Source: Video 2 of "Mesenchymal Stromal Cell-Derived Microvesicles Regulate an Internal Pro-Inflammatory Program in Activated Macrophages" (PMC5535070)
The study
The authors collect microvesicles released by mouse adipose-derived mesenchymal stromal cells and test what they do to activated (M1) macrophages, in culture and in a mouse peritonitis model.

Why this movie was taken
It is the control for live imaging of macrophages given vesicles pre-labelled with the red fluorescent membrane dye PKH26. Here the dye is used without vesicles. The cells are macrophages grown from C57BL/6 mouse bone marrow and polarised to M1 with IFN-γ and LPS for 24 h. Single panel, labelled "Non-MVs PKH26 Control"; the cells appear in a grey transmitted-light-type image, and any PKH26 signal would be expected in red. The red title and scale bar are annotations. Zeiss LSM 880 laser scanning microscope; the methods say imaging lasted 4 h, but the frame interval and the exact span of this movie are not given and no clock is printed. Scale bar 50 µm.

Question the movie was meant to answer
Without vesicles, does red PKH26 signal appear on or in the macrophages over time, and if so where?

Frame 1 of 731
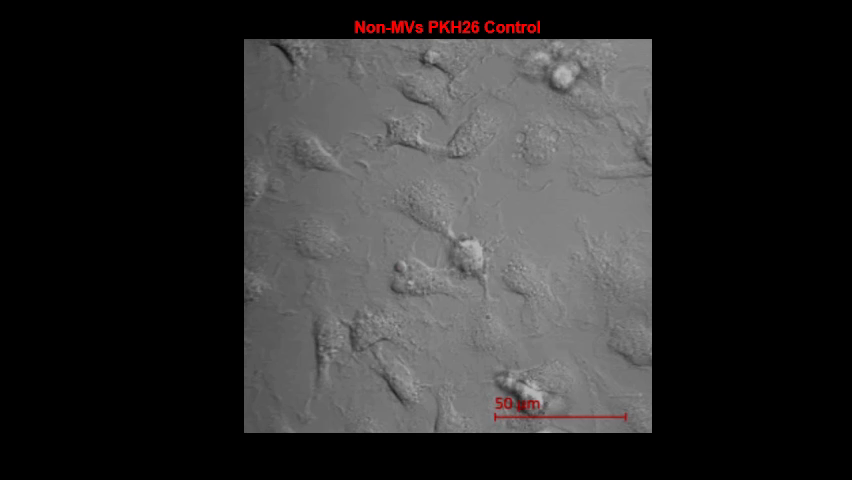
These bone-marrow macrophages, pushed to the M1 state by IFN-γ and LPS, are adherent phagocytes. Actin drives their ruffles and protrusions, and they constantly internalise membrane and fluid, passing the cargo through endosomes to lysosomes. PKH26 is a lipophilic dye whose long tails insert into lipid bilayers. In water it self-aggregates into vesicle-like particles or micelles that cells can internalise much as they would vesicles (PMC12087298). This control asks whether dye alone labels the macrophages: a diffuse outline would suggest insertion into the plasma membrane, while internal puncta would suggest endocytosed particles.

At the start, most cells are attached and well spread, some flattened and others elongated with tapering processes that reach neighbours. Their granular cytoplasm, seen by transmitted-light relief, fits a rich load of vesicles and lysosomes, and one round, flattened cell has clear vacuoles about 4 µm wide near its rim, probably macropinosomes or phagosomes. A few thick, rounded cells sit among or on the spread ones; they may be loosely attached, dying or being engulfed, which one frame cannot settle. The cell reaching toward the central rounded one carries a sphere about 4 µm wide at its far edge, beside a larger smooth lobe; these could be blebs, captured debris or phagosomes. No convincing PKH26 signal is present on any macrophage. The sphere has a barely detectable tint, which could be autofluorescence, so this is essentially an unlabelled baseline.

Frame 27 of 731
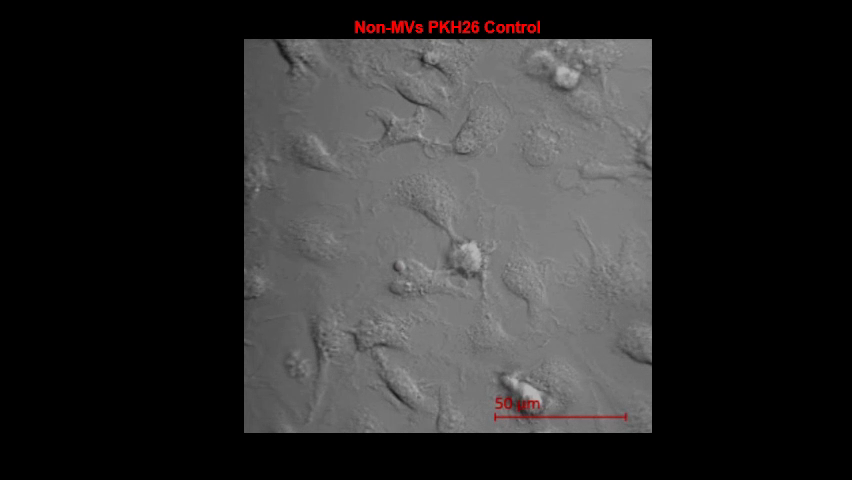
The macrophages are reshaping through actin-driven protrusion while most cell bodies stay nearly in place, so they are surveying locally more than migrating. The stellate cell in the upper group extends a forked arm with a curled tip, its bridge to its neighbour thins, and that neighbour spreads a thin lamella around its body. Near the lower left, another cell draws out a long tapering process, probably a still-adherent tail under actomyosin tension.

Membrane traffic is visible in the round, flattened cell: the clear vacuole on one side shrinks stepwise and is gone by about frame 25, while clear bodies on its other side stay distinct. That selective loss fits a shrinking or fusing macropinosome better than a change of focus. A ring appears beside the central rounded cell, either a new vacuole or a looped ruffle. That rounded cell stays tethered and is not visibly engulfed. On the cell to its left, the small sphere persists without retracting, which favours captured debris over a short-lived bleb. A granular cluster about 7 µm across arrives in cell-free space between frames 17 and 21 and drifts toward the long-tailed cell, so it is probably loose debris or a cell fragment.

No PKH26 signal is visible on or inside these active cells beyond the faint tint the sphere already had.

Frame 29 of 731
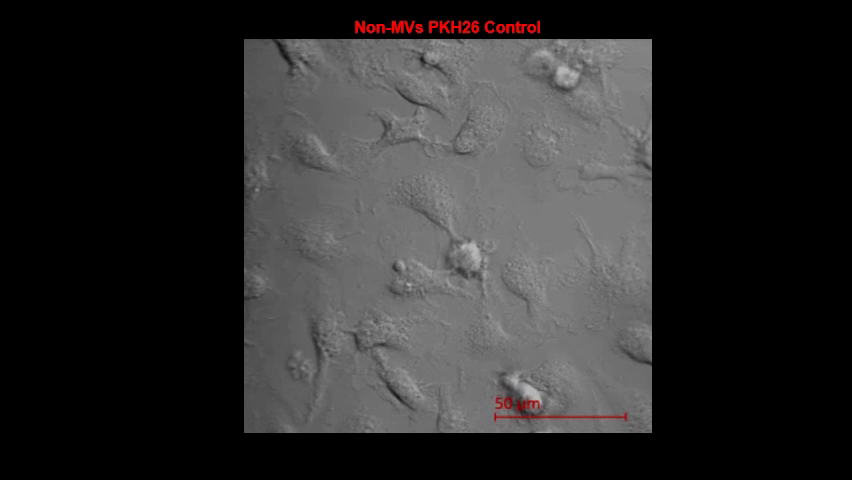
The macrophages hold their positions over this very short step, and only their thin edges and cytoplasmic granules shift, as expected when actin remodels protrusions faster than a strongly adherent cell can move its body. The curled tip on the stellate cell's forked arm is less distinct, probably because it is retracting or folding, while its bridge to the neighbour stays intact. In the round, flattened cell nearby, granules rearrange slightly around a persistent clear area. This could reflect vesicle transport along the cytoskeleton, but the clear area could be either a nucleus or a vacuole, and a small focus change could also alter the texture.

The ring beside the central rounded cell is still present, so it is not a momentary fluctuation, though whether it is a vacuole or a ruffle remains open. The rounded cells show no progress toward engulfment, and no PKH26 signal appears on or in any macrophage.

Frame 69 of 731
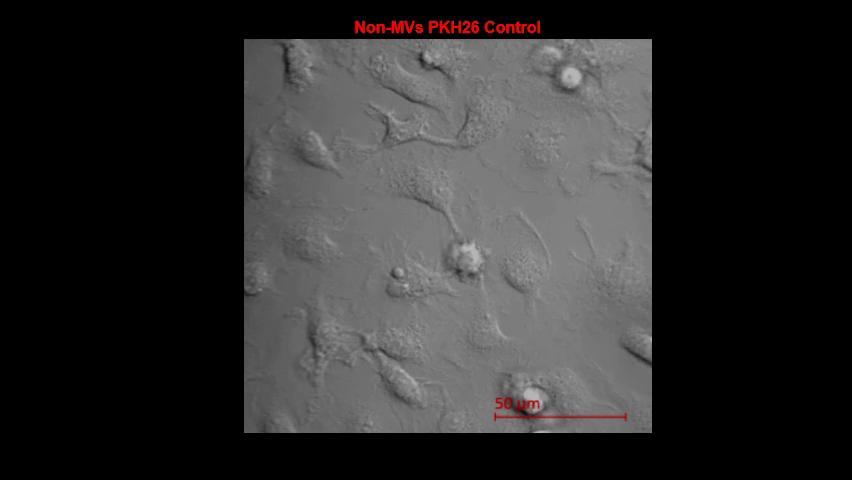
The macrophages now pull in as much as they push out, which fits actomyosin contraction balancing actin-driven protrusion. The stellate cell's ragged bridge to its neighbour consolidates into a straight, smooth cable, probably under tension, as the neighbour's wide lamella withdraws. At the right edge, a broad arm narrows and its sheet-like front withdraws, while the cell right of centre raises a long, curved process.

The long-tailed cell captures the granular cluster: the cluster meets the tail by about frame 33-37, then flattens against it as the tail shortens. It came from cell-free space, so it is not part of that cell, and this is binding and perhaps early engulfment by a macrophage.

The ring beside the central rounded cell disappears as the arm of the sphere-bearing cell draws back, favouring a ruffle over a lasting vacuole. The upper-right rounded cell becomes a smooth sphere, consistent with detachment or death. The bright body near the scale bar also rounds up and now appears encircled by a granular cell, possibly early engulfment, but overlap would look similar.

Despite this active membrane remodelling, no new PKH26 signal appears.

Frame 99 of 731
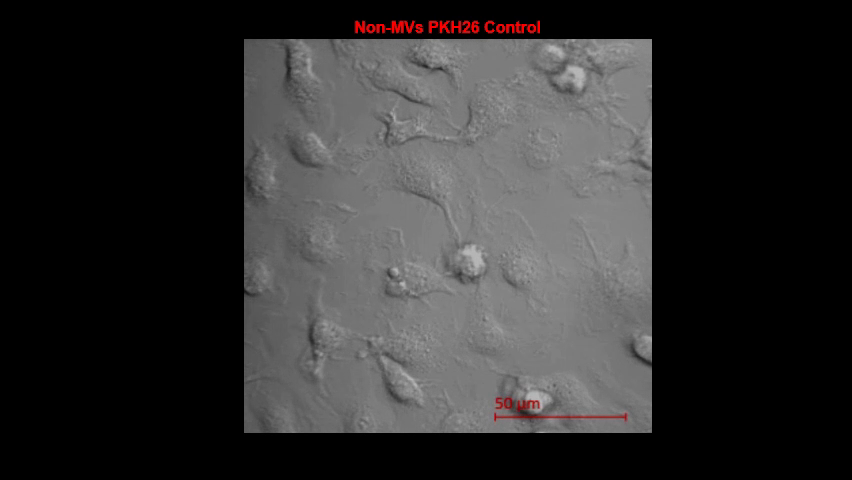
The macrophages are dismantling many of the processes they had just raised and spreading flatter, as actin-rich folds collapse and protrusion restarts elsewhere. The cell beneath the central rounded one first loses its stiff, curved tail, then settles into a low, flat shape. The curved process right of centre fades to a faint strand, and the stellate cell's forked arm shortens into a spiky tuft. Its bridge to the neighbour becomes thinner and more ragged, so the tensed cable was a passing state.

The long-tailed cell keeps hold of the captured cluster, which loses its lumpy outline and becomes a smoother, low bulge along the tail. That fits a tight phagocytic contact, although a sheet spreading over it and plain flattening look alike.

The smooth upper-right sphere turns lobed early and stays so, which weakens my reading of simple detachment or death. Its cortex is deforming, by blebbing in a living or dying cell, or because a neighbour is pulling on it. The body near the scale bar also loses its roundness while its granular partner spreads a smoother sheet, but engulfment remains unproven.

In the round, flattened cell, granules now ring the clear area, favouring a nucleus with perinuclear organelles. No PKH26 signal appears.

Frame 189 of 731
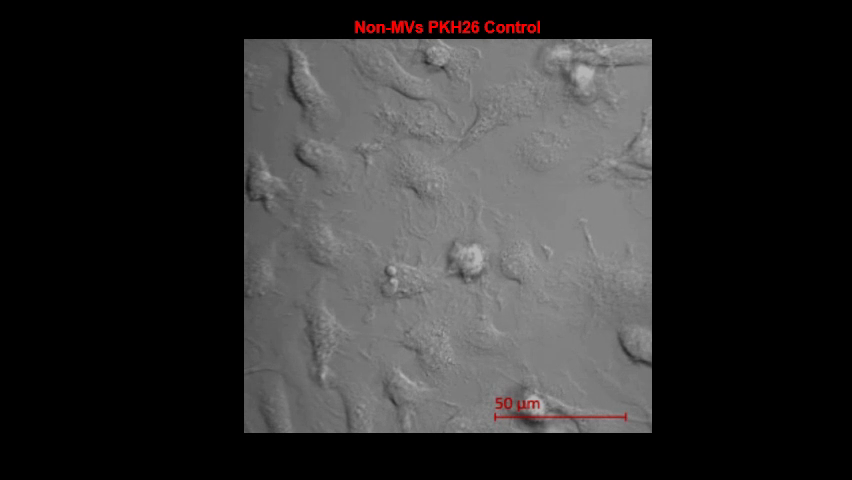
The macrophages are breaking old contacts and re-spreading, which probably reflects adhesions being released and actin redeployed to new fronts. The cell above the central rounded one gradually pulls in its long process, yet the rounded cell stays put, so that strand was not its only anchor. Neighbours below and to the left also reach toward it, then their links thin. Repeated contact without enclosure looks more like probing or adhesion than engulfment, though its irregular surface leaves its health uncertain.

In the lower-left trio, the links thin and part, leaving the long-tailed cell elongated and the others separate. The captured cluster can no longer be told apart from that cell by about frame 139, and bright granules are left in its tail; engulfment is the likely reading, but break-up on the surface is possible. The stellate cell holds its raised shape longer, then flattens into a granular sheet as its cable-like bridge disappears. Near the scale bar, the partner's broad sheet narrows to an arm while the bright body remains, weakening the engulfment reading there.

The sphere on its carrier cell persists, but no PKH26 signal is visible on or inside any macrophage, despite this extensive surface remodelling.

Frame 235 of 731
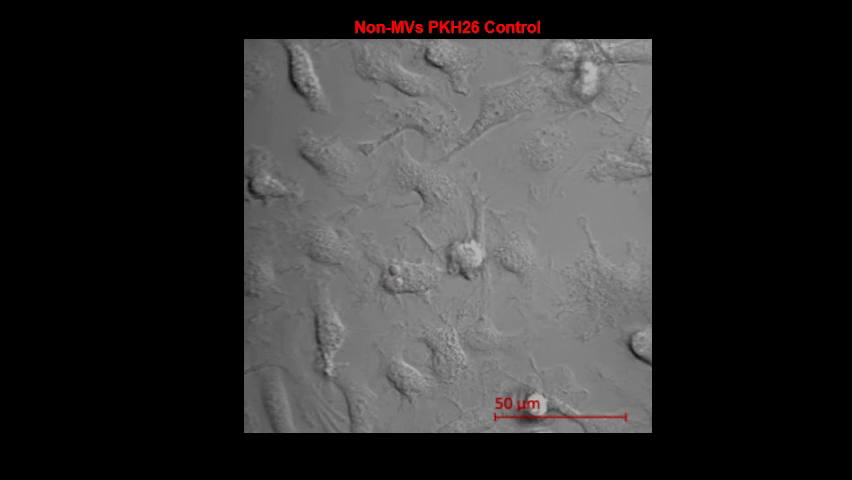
The macrophages are gathering their flattened sheets back into compact bodies and firmer arms, as actomyosin contraction would do, while some still probe outward. The stellate cell's arm is raised early, then smooths into a taut process with a flared tip that probably anchors it. The cell below it later develops a concave edge, a shape typical of contraction between adhesions. In the lower-left trio, the middle cell withdraws its trailing process and rounds up, leaving fine spikes that are probably retraction fibres.

Thin parallel strands above the central rounded cell gradually give way to one thick, branched arm joined to it. If the arm is its own, the cell is alive and protruding; a neighbour reaching in would look similar. The upper-right body elongates into two stacked lobes, but division, blebbing and overlap cannot be separated.

The sphere-bearing cell keeps its sphere. From about frame 219 its smooth compartment beside the sphere carries a trace of PKH26-like signal, perhaps dye held in a vacuole or autofluorescence, but it is too faint to call uptake. No other macrophage shows signal.

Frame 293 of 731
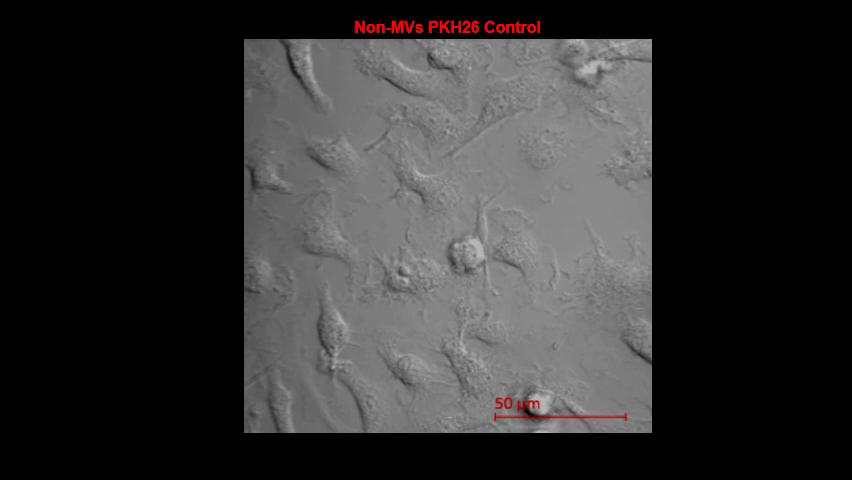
The macrophages are polarising: scattered spikes are replaced by fewer, directed arms, probably as actin assembly concentrates at one front while myosin pulls in the rest. The rightmost cell of the lower trio shows this best. It gathers its fringe into one granular arm by mid-interval, then the arm thins to a ragged tip, while fine strands, probably retraction fibres or tethers, still span to its neighbour. The smooth, rounded cell at the right edge flattens and turns granular late, so it is probably alive and re-adhering.

The central rounded cell loses its small basal loops and becomes compact. The arm beside it thins into a straight strand running past it, which weakens my idea that the arm was its own. The upper-right lobes collapse into an irregular mass without separating, making division less likely.

The sphere-bearing cell spreads a spiky fringe around its persistent sphere. The possible PKH26 trace there is not confirmed, and no macrophage shows convincing signal.

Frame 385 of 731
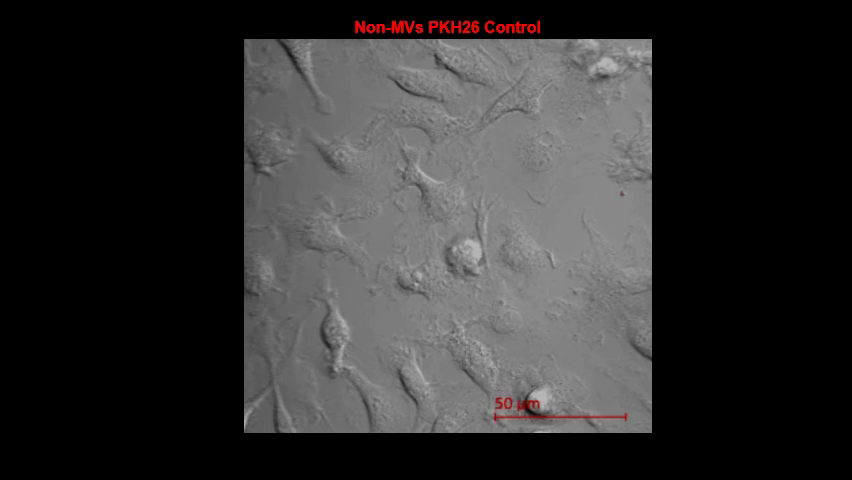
The macrophages are swapping long processes for compact, aligned bodies, probably as adhesions release and myosin contraction gathers the cortex. The rightmost cell of the lower trio first stretches its knobbed arm, then shortens it steadily and absorbs it, leaving a short fringe on a narrower, granular body. The middle cell narrows from a rounded shape into a spindle, and the strands between them largely disappear. Late on, the upper cells also sharpen into spindles and one gains a concave edge, as expected of tension between anchors. Others do the opposite: the cell right of the central rounded one flattens, and long processes cross at the lower left.

The central rounded cell becomes more lobed, perhaps through blebbing, but remains unengulfed, with the adjacent strand still there.

Late on, a PKH26-like speck on a small, jittering particle lies in the cell-free space just off the right-edge macrophage. It is probably a drifting dye aggregate, because it is outside any evident cell body. From about frame 367 a much weaker spot also sits at the lower margin of the left-edge macrophage, too faint to call uptake; no macrophage shows convincing signal.

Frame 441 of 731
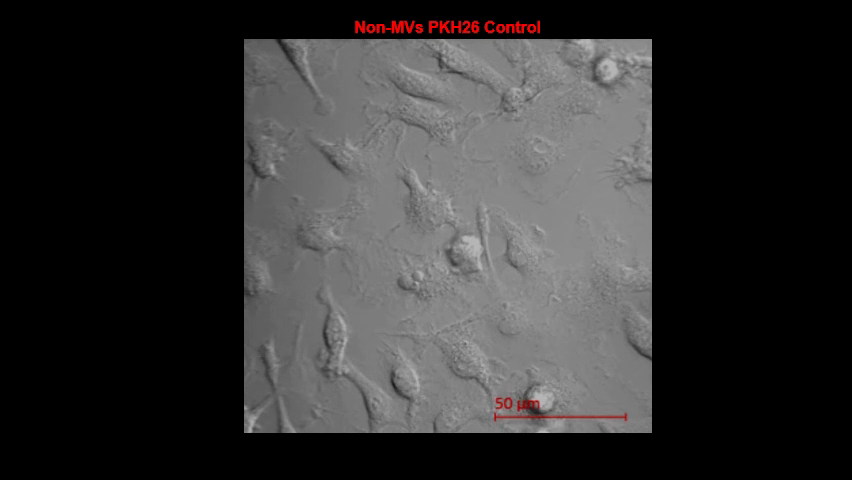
The macrophages are contracting their bodies while sending out thin probes, probably as myosin tightens the cortex and actin bundles extend at selected points. The rightmost cell of the lower trio lengthens a fine process toward its neighbours, then a second on the opposite side, while its body shortens and broadens. The middle cell keeps its spindle shape at first, then quickly rounds into an oval, leaving thin strands that are probably retraction fibres. Late on, the concave upper cell loses its taut edge, and a granular knob appears where a lengthening neighbour meets it. This could be a contracted cell front or contact between the two, but fusion is not shown.

The upper-right mass resolves into a smooth sphere again, so its lobing was reversible. The cell above the central rounded one touches it without enclosing it.

The extracellular PKH26-like speck fades by about frame 411, just as its particle blurs from a sharp dark grain into a pale ring, so it has probably drifted out of focus rather than lost its dye. Its uptake is not visible. The weak spot at the left-edge macrophage's margin lasts until about frame 419; its loss could reflect focus or video compression. No macrophage gains convincing signal.

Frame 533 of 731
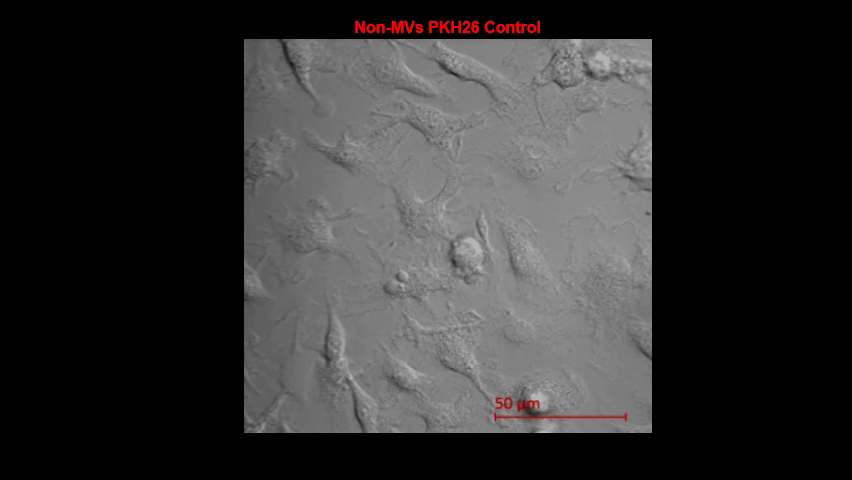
The macrophages are resolving contacts through contraction and release. The granular knob between the upper cells is drawn back toward the smooth sphere as the body behind it thickens. A taut strand briefly spans from the cell below, then disappears, so the knob was probably a contracting cell's end, and nothing here supports fusion. That compacted cell now presses against the sphere, which becomes irregular; adhesion, pulling or early engulfment could each explain this.

The cell above the central rounded one withdraws its foot from it and opens a concave, two-armed front, as expected of tension between anchors. The middle cell of the lower trio first rounds up, then flattens again, so its rounding was reversible. The sphere-bearing cell stretches, with its two smooth bodies carried at its tip and the smaller one faintly tinted late on.

From about frame 501, PKH26 signal reappears on a small particle beyond the right-edge macrophage's spiky arms. It jitters, brightens and dims with focus, and drifts outward, fitting a floating dye aggregate that is not captured. A small spot also returns on the left-edge macrophage at frame 487 and again from about 517, at its lower margin. It is weak, but its recurrence at one site suggests dye bound to that cell.

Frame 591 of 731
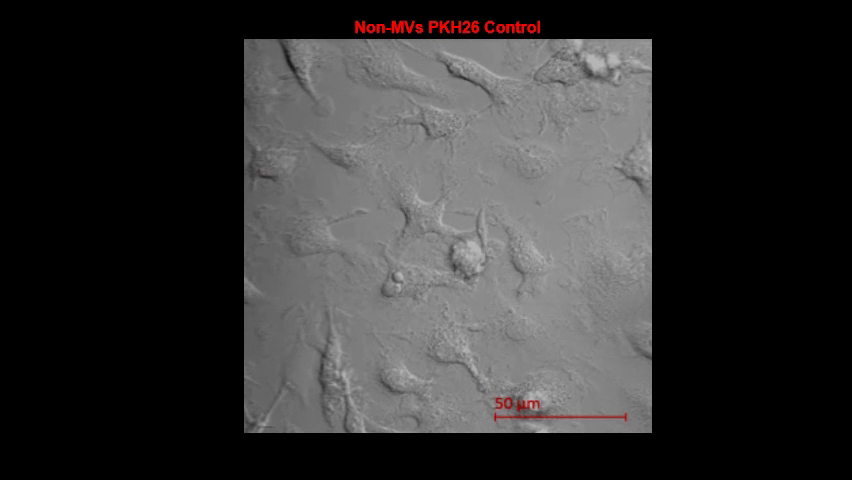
The macrophages are collapsing broad fronts and re-forming as narrow-armed, contracted cells, probably as edge adhesions release and myosin tension concentrates at the remaining anchors. The rightmost cell of the lower trio shows this stepwise: its wide, ruffled front shortens steadily, folds into a small flap, then is absorbed, leaving a granular, spiky body on its tail. The cell above the central rounded one pulls into a star, and one arm reaches the rounded cell early. The sphere-bearing cell also stretches to its base, carrying its spheres at the far end. The rounded cell is now touched from several sides but still not enclosed.

The upper-right sphere splits into bright lobes that persist; blebbing or fragmentation of a dying cell seems likelier than division, but neither is proven.

The extracellular PKH26 particle is last seen at the field's edge around frame 537. At the left-edge macrophage, a compact spot shows briefly near frame 549 at the lower margin, and a weak streak returns there from about frame 577 and remains to the end. This is the best candidate yet for cell-associated dye, perhaps a bound aggregate, though surface, internal and underlying positions cannot be separated. No other macrophage shows convincing signal.

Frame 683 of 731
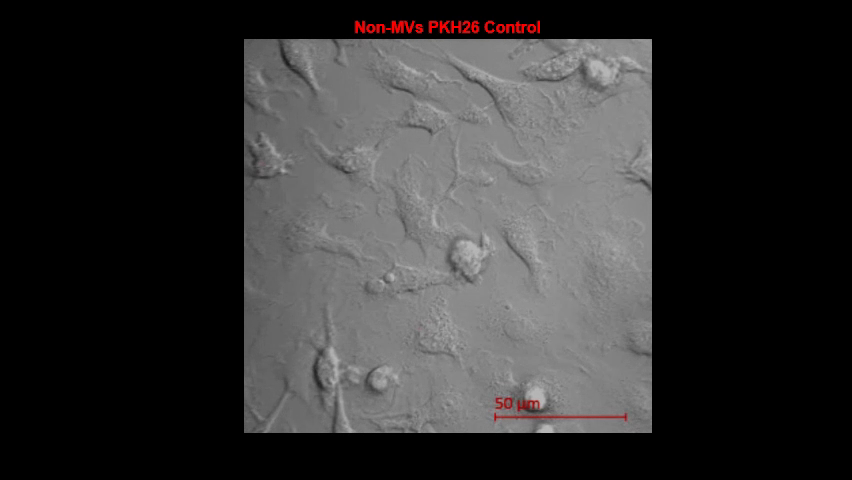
The macrophages are trading adhesion for contraction, probably as myosin tightens the cortex while edge adhesions let go. In the lower trio, the middle cell rounds up by mid-interval, while its rightmost neighbour steadily shortens its thick tail and spreads into a granular sheet. The long-tailed cell gathers into a compact body, with a knob reaching toward the rounded one. The star-shaped cell flattens but keeps a branched arm, which meets a thin strand let down by the upper cell at about frame 640-655, so the two cells build one bridge from both ends.

The upper-right lobes regroup into one rounded mass, weakening my fragmentation reading. The body near the scale bar becomes round and bright again. The spindle-like strand beside the central rounded cell shortens to a stub that joins its side, and the rounded cell remains unenclosed.

The left-edge macrophage contracts into a spiky mound, and its weak PKH26 spot recurs through most of the interval, moving about 3 µm inward from the margin to lie over the body. This strengthens association with the cell and fits a bound aggregate swept inward or engulfed, but does not prove internalisation. From about frame 651 a fainter speck comes and goes on the trio's rightmost cell, clearest near frame 675. No diffuse membrane labelling is visible.

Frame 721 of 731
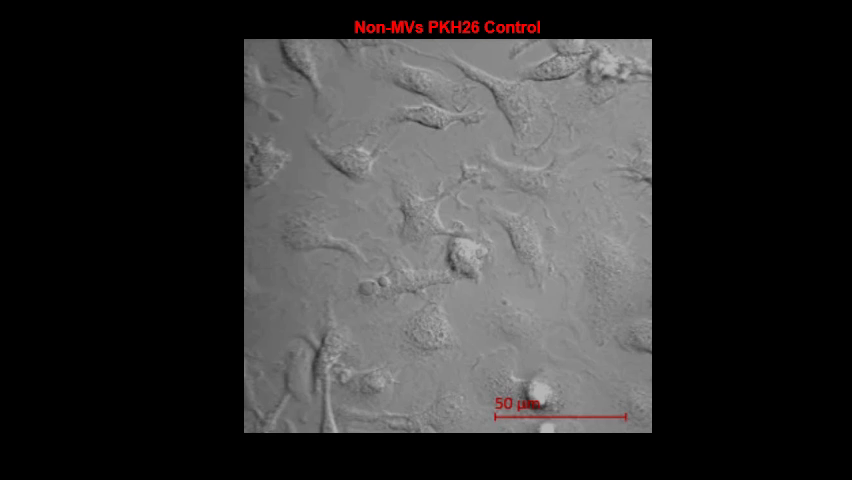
The macrophages are releasing distant contacts and drawing in their fronts, probably as adhesions detach and actomyosin retracts the freed arms. The bridge between the star-shaped cell and the upper cells thins near its upper end and parts by mid-interval. The branched arm then shortens into a knobbed process on the star-shaped cell, while a short stub is left above, as expected if each cell takes back its own part. The large fan-shaped cell above steadily gathers its ruffled sheet into a narrower front, leaving a thin curved edge late on, while the cell below bows into a concave, two-armed shape.

The lower trio's middle cell flattens from its sphere, so its rounding again proves reversible. The upper-right mass becomes lobed late; blebbing or tugging remain possible. The central rounded cell is touched but not enclosed.

PKH26 signal on the left-edge macrophage dims after about frame 689 to faint flickers, and the speck at the trio's rightmost cell fades alongside it. Detachment, bleaching, focus or video compression could explain this, so the loss does not show that the dye left, but nothing accumulates as sustained uptake should. No macrophage ends with convincing dye signal.

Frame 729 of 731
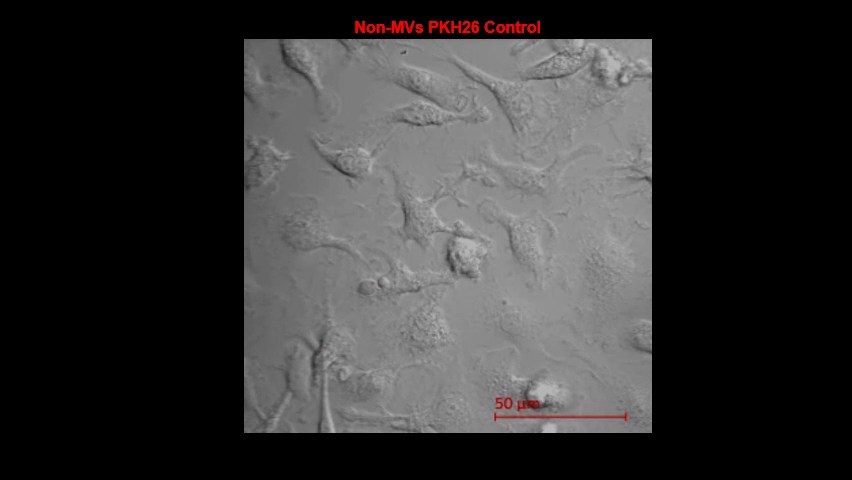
The macrophages mostly hold their positions over this very short step, while a few fronts re-form locally, probably as new Arp2/3-driven actin sheets push out where folds have collapsed. The large fan-shaped cell's thin curved edge breaks into small folds as a faint ruffled sheet extends beside it, which partly reverses the narrowing I described. The concave cell below broadens one arm into a flat, blunt lobe. In the lower trio, the middle cell goes on flattening from its rounded state, and a thin arc-edged sheet shows beside it. The star-shaped cell narrows slightly, its arm lying against the central rounded cell without enclosing it. These are individual cells changing edges, not a switch of the whole field from retraction to spreading.

The upper-right mass resolves into smoother lobes, and the body near the scale bar flattens, so both still deform without proving death or engulfment.

A small dark particle appears in cell-free space at the top, without clear PKH26 signal. At most a barely detectable tint remains at the left-edge macrophage, so no macrophage ends convincingly labelled.

